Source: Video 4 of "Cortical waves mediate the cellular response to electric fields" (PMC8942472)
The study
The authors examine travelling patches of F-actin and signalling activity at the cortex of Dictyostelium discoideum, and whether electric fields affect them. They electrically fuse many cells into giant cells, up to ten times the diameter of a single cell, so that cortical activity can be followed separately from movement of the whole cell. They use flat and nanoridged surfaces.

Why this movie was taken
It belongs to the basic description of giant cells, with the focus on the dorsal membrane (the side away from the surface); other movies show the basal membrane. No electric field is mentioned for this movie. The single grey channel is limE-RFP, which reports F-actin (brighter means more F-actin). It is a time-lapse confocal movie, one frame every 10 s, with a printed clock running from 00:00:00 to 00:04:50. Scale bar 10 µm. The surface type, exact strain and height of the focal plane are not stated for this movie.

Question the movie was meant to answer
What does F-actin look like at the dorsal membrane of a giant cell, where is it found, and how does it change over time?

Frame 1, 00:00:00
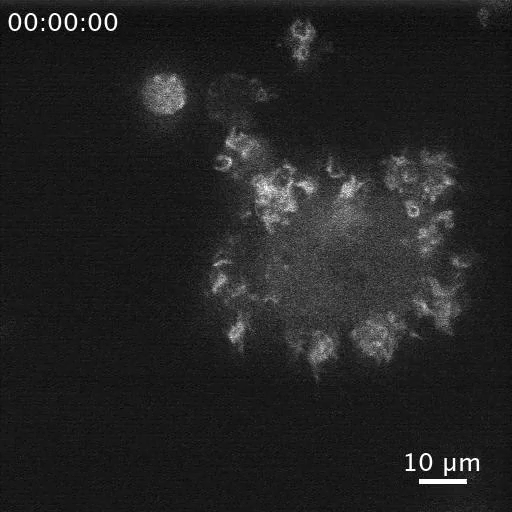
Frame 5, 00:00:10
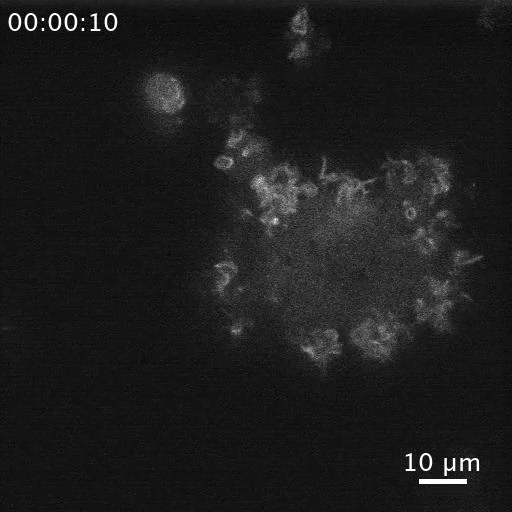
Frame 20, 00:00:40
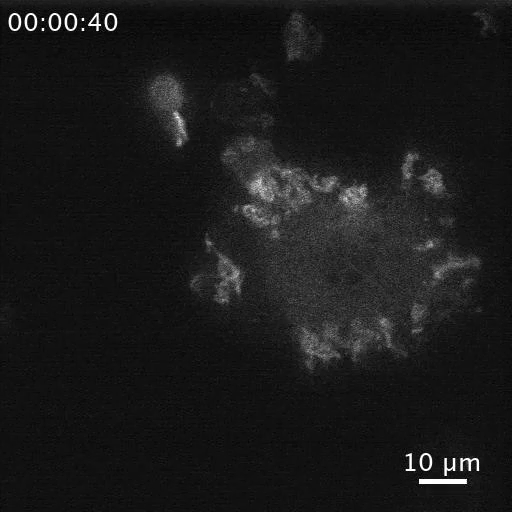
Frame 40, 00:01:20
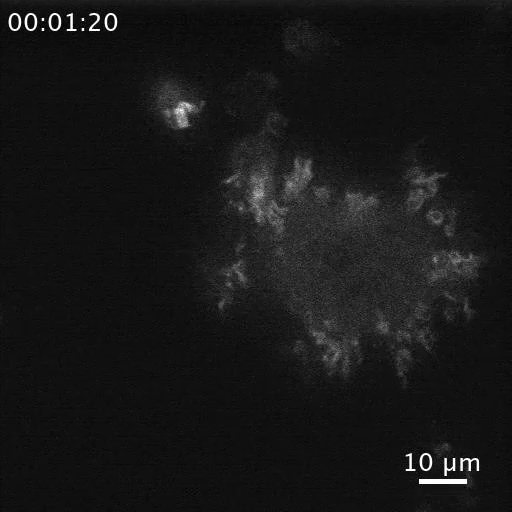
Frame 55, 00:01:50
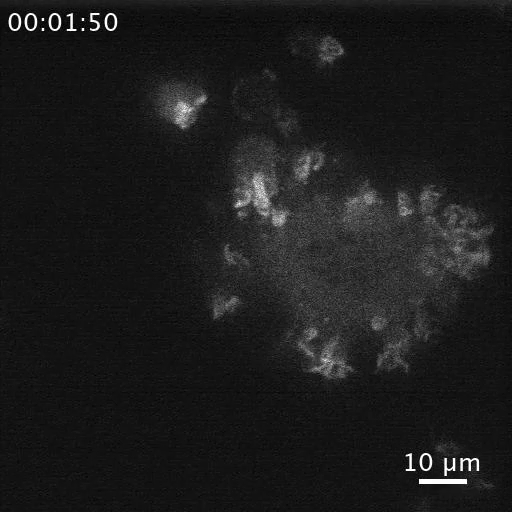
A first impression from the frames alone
A small cell goes almost wholly silent between actin bursts, while the giant cell never does. Seen: the top cell is ruffled from 00:00:00 to 00:00:30, then a smooth dim disc from about 00:00:50 to 00:01:20. A patch ignites on its right side by 00:01:40 and spreads until about 00:03:00. The cell is a smooth disc again from about 00:03:30 to 00:04:10, then ignites on its left side by 00:04:40. The two onsets are roughly 3 minutes apart and on different sides. Over the same time the giant cell always has many active sites. Established: an excitable cortex has a refractory phase. Inference: a small cortex may fire and recover as one unit, while a giant cortex holds many units out of phase, so it never falls silent. The notes mention only this cell's first ignition. Two onsets do not show a rhythm.

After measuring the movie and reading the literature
Small cell flickers like a patch of giant
One small amoeba nearly lost its visible actin twice in five minutes while a neighbouring giant never did, but most equally small stretches of the giant's edge also went quiet at times, so the contrast may only reflect how much membrane is watched.

Two needed tests limit this report. I found no basal plane for the small cell in Video 4, so silence of the whole cell cannot be checked there. In a paired-plane cell elsewhere the test came out mixed, partly against my first reading.

In Video 4 one small cell (n = 1) nearly loses sharp F-actin twice: 329 pixels at the start to 5 at 90 s, back to 260, then 4 at 240 s and 140 at 290 s; blank areas scored 0 on a closely similar threshold. The quiet spells are shorter than described, since single spots persist at 50-60 and 210-220 s and one appears at 250-260 s. In the first the section also dims and shrinks. The one giant is never silent.

Does size matter? I compared the small cell with equal windows on the giant's rim. Ten of 16 fall silent at least once at two cut-offs, 12 of 16 at the loosest; average silent fractions are close to the small cell's, 12 against 13% at the middle cut-off, and windows are nearly uncorrelated. So the giant does hold many patches out of step, as the reader proposed, and its constant activity follows from that. But 6 of 16 windows were never silent, windows differ widely, and another small cell was never silent in 30 frames. The comparison cannot show that a small cortex is, or is not, a single unit.

Is the quiet real or a matter of plane? Videos 10 and 11 show two planes of one field. One small cell there repeats the smooth and ruffled phases. At 310, 440 and 450 s its dorsal section is smooth while its base has bright actin, so a dorsal section can mislead. However, near 190-200 s the cell body looks nearly quiet in both planes, and the planes correlate (0.38; 0.60 away from the giant). I first counted basal actin in 7 of 7 dorsal-silent points; part of that was the touching giant, and the half-window count is 4 of 7 or 2 of 7 by cut-off. True near-complete quiet spells therefore remain possible.

Seen: intermittent activity in one small cell and in most giant windows. Untested: its cause, any refractory unit, any rhythm, any rule for small cells in general. The source paper already states one wave in single cells, many in giants, and refractory behaviour; PMC8479871 reports transient spots in very small cells. What remains new is a description of silent time in one cell, of modest interest.

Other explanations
1. Whole small cortex fires and recovers as one unit with a shared refractory phase, about 20%. FOR: two troughs in 1 cell; second trough keeps most of its body signal; paired cell nearly quiet in both planes at about 190-200 s and planes correlated (r 0.38-0.60); 6 of 16 giant windows never silent. AGAINST: 10-12 of 16 giant windows also go silent; the bright left small cell is never silent (0 of 30 frames, 214-511 px); spots persist through parts of the quiet spells. Two onsets cannot show refractoriness; no perturbation or long series exists to test it.
2. Out-of-plane sampling alone produces both troughs, about 10%. FOR: first trough dims and shrinks; the Video 12 continuation nearly loses the cell body at about 390-440 s; 3 clear time points (310, 440, 450 s) in the paired cell; cups often start near the base. AGAINST: second trough keeps its body at 230-240 s; paired cell can be quiet in both planes.
3. Bleaching or display scaling, under 3%: activity recovers, thresholds scaled per frame.

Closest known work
Nearest: PMC8942472 (source, opened): one wave in a single cell, many in giants, excitable with a refractory period. Same contrast; left over is only a silent-time description of one small cell.
PMC8479871 (opened, passages): PIP3 in actin-inhibited Dictyostelium in 3D; very small cells show only transient spots that appear and disappear, or noise. Same size dependence; no F-actin, no giants.
PMC5154761 (opened, passages): over 90% of de novo macropinocytic cups start near the base, most mature cups on top. Makes a quiet upper section plausible during activity below; silence not measured.
PMC7465517 (opened, passages): usually one pseudopod at a time, second one inhibited cell-wide; about 15 s scale, not minutes.
PMC6432713 (opened, passages): all-or-none Ras/PIP3 excitation with refractory phase.
Gerhardt 2014 (giant cells) is cited by the source; not found in the search and not read.

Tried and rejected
My earlier 7 of 7 basal-active count is withdrawn as contaminated by the giant; the far-half version is itself conservative, since it ignores half the small cell. The dim central cell could not be tracked; its numbers are not used. Video 12 beyond 300 s gave a further bright phase, near disappearance and re-ignition near 490 s, but with the field on, a label overlapping, a neighbour colliding and the cell leaving the plane; no interval measured. Fractions depend on threshold: at 8 and 10 the top cell is silent in 0-10% of frames and giant windows in 3-15%; at 12 the top cell is slightly more silent than windows at two of three cut-offs (13 against 12%, 23 against 20%), slightly less at the third (7 against 9%).

